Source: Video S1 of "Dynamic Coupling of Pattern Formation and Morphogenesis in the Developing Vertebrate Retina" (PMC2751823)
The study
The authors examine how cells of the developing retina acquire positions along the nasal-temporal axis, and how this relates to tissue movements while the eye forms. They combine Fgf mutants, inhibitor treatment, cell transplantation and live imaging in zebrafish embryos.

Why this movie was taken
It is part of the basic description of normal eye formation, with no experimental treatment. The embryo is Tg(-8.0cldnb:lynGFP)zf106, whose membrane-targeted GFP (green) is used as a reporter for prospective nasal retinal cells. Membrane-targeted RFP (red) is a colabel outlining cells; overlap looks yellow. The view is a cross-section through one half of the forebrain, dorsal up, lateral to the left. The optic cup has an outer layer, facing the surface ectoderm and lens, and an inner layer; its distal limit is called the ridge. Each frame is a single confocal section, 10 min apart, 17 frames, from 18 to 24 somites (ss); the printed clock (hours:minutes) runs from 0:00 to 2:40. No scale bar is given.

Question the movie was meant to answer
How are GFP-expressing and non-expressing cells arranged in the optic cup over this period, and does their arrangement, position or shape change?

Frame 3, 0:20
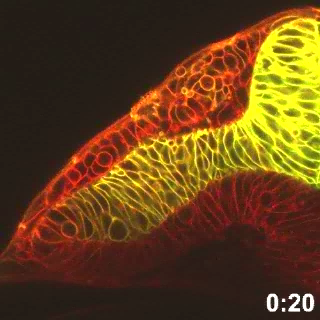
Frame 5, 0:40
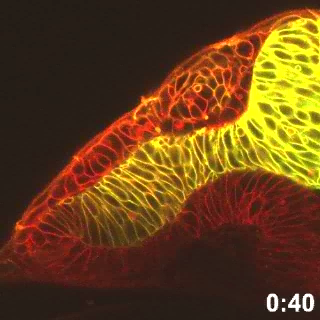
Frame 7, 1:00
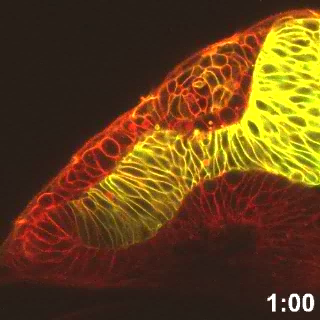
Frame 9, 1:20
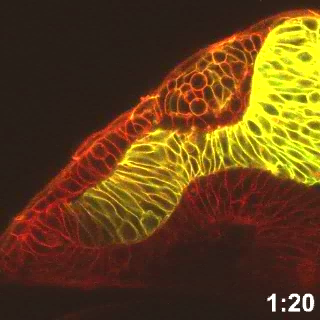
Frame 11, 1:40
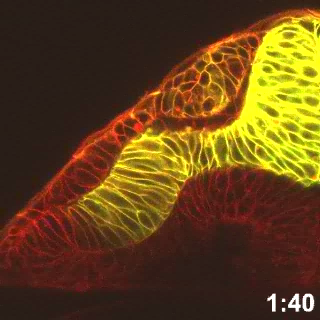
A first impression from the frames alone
Reporter boundary withdraws apically while its basal end stays beside the lens placode. Frames: the GFP domain first reaches almost to the ridge, then GFP-poor cells occupy the distal outer layer. The apical end of the boundary withdraws more than the basal end, mostly by 1:20, and columns change orientation as the boundary tilts. No scattered cells appear across it. Knowledge: in later work, cells flow around the rim into this layer. Inference: a moving sheet would carry both ends of the boundary, so the difference suggests basal anchorage to lens matrix, apical shortening by loss of rounded cells, or a pivot about the lens contact. Reporter fading or focal drift in this single section could mimic it.

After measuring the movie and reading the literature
Nasal boundary tilts late with the retinal sheet
In one zebrafish movie the edge of the prospective nasal retina tilts late, its deep end shifting while its lens-side end stays put, but all six places measured along the nasal sheet turn by about the same total angle, so the tilt needs no special anchor at the edge.

As the optic cup forms, cells move round the distal ridge into the outer layer, where prospective nasal cells already sit. The first reader saw the nasal reporter edge retreat apically while its basal end stayed by the lens, and inferred anchorage, apical loss or a pivot.

What remains untested comes first. No boundary cell was tracked singly in this movie, there is one plane, no second movie covers the late period, and no perturbation addresses cause.

The difference between the two ends is partly confirmed, in one movie. By green/red ratio the basal end is nearly still from 0:40, while the apical end jumps by 26-29 px within 20 minutes, is flat until about 1:40, and then moves about 10 px. The jump coincides with the largest frame changes and with rounded ridge cells, so it is insecure. Raw green disagrees: it places the apical end far inward early and attributes the later change to the basal end. I trust the ratio more because apical signal dims.

The late tilt is not confined to the boundary. Six of six tissue-scaled points along the nasal domain turn by 21-30 degrees between 0:40 and 2:40, against 2-9 degrees at three brain controls. At fixed image points dorsal columns turn before boundary columns, so this is progressive bending rather than rigid rotation. Inference: the boundary is carried along as the sheet curves round the lens. That is a pivot in geometry; its cause is unknown.

The early phase differs. In Video S2 only one of five positions, the edge, reorients, and the one tracked edge cell moves about 25 px basally as it swings upright. A fixed basal end is therefore not general up to 21ss. Pinning after that stage remains possible.

The paper reports boundary displacement, cell elongation, nasal compaction and stable GFP-positive counts. Its Fig 3B outlines already draw the tilt without comment. The nearest later work describes rim cells with stable apical domains and active basal protrusions, and an invariant basal perimeter with a growing apical one; my rough apical arc goes the other way, and its dorsal landmark is subjective.

The result is a modest geometric detail of known rim involution and cup folding. A decisive test would follow single boundary cells in three dimensions from 20 to 24ss.

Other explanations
1. Basal anchorage to lens matrix at the boundary. For: basal end nearly stationary from 0:40. Against: 1 of 1 Video S2 edge cell moves about 25 px basally with brain shift <=4.5 px, and 6 of 6 points turn, not only the boundary. Late attachment after 21ss is not excluded, nor is an anchor acting on the whole sheet. About 0.15.
2. Apical shortening by loss of rounded cells. For: rounded cells in frames 1-3; apical arc shortens. Against: about 20 GFP-positive cells per section throughout (Fig S4, n=4). About 0.05.
3. Pivot about the lens contact. Fits the late geometry and is contained in the best explanation; as a cause, untested.
4. Focus or intensity artefact as the whole explanation. For: raw green misplaces the apical end by 17-64 px in frames 3-9 and reverses which end moves after frame 5; the early jump falls at the largest frame changes. Against: column angles, which do not use the reporter threshold, turn at 6 of 6 points. About 0.12.
5. GFP fading at the edge. For: graded edge, single section. Against: stable GFP-positive counts (Fig S4) and clone displacement with the same kinetics (paper). About 0.05.

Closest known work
PMC2751823 (source, opened): nearest. Same movie; displacement, elongation and compaction reported, tilt visible in Fig 3B. Left as new: separate apical and basal positions and the shared column turning, in one embryo.
PMC5380436 (Sidhaye and Norden 2017, opened in passages): rim cells have a stable apical domain and directed basal protrusions; basal area of the neuroepithelium falls about 45%, mainly 15-21ss, apical area rises. Agrees with a mobile basal end early; no nasal reporter boundary in the passages read.
PMC5110244 (Nicolas-Perez 2016, opened in passages): basal perimeter invariant, apical perimeter increases, 18-24 hpf. Basal result agrees; apical result is opposite in sign to my rough GFP-domain arc (whole retina, other plane).
PMC4337729 (Heermann 2015, opened in passages): epithelial flow round temporal and nasal rims.
PMC7044464 (not opened; abstract opening only): optic cup movements need neural-crest-dependent basement membrane.

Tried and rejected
My first reading, one shared rotation explaining the whole tilt, was narrowed: Video S2 shows the early swing at the edge only (1 of 5 points), and fixed-point angles show dorsal columns turning before boundary columns. Raw green isocontours: cut across columns. Ratio thresholds 0.30-0.40: similar late pattern, frames 1-4 unstable; output cut during 0.40. Phase-correlation stabilisation: cumulative and direct shifts disagree, used only to bound drift. Automatic segmentation of the Video S2 edge cell: merged with its neighbour or lost its apical end in many late frames, so its endpoints rest partly on magnified views. Single-cell tracking in Video S1 was not attempted.

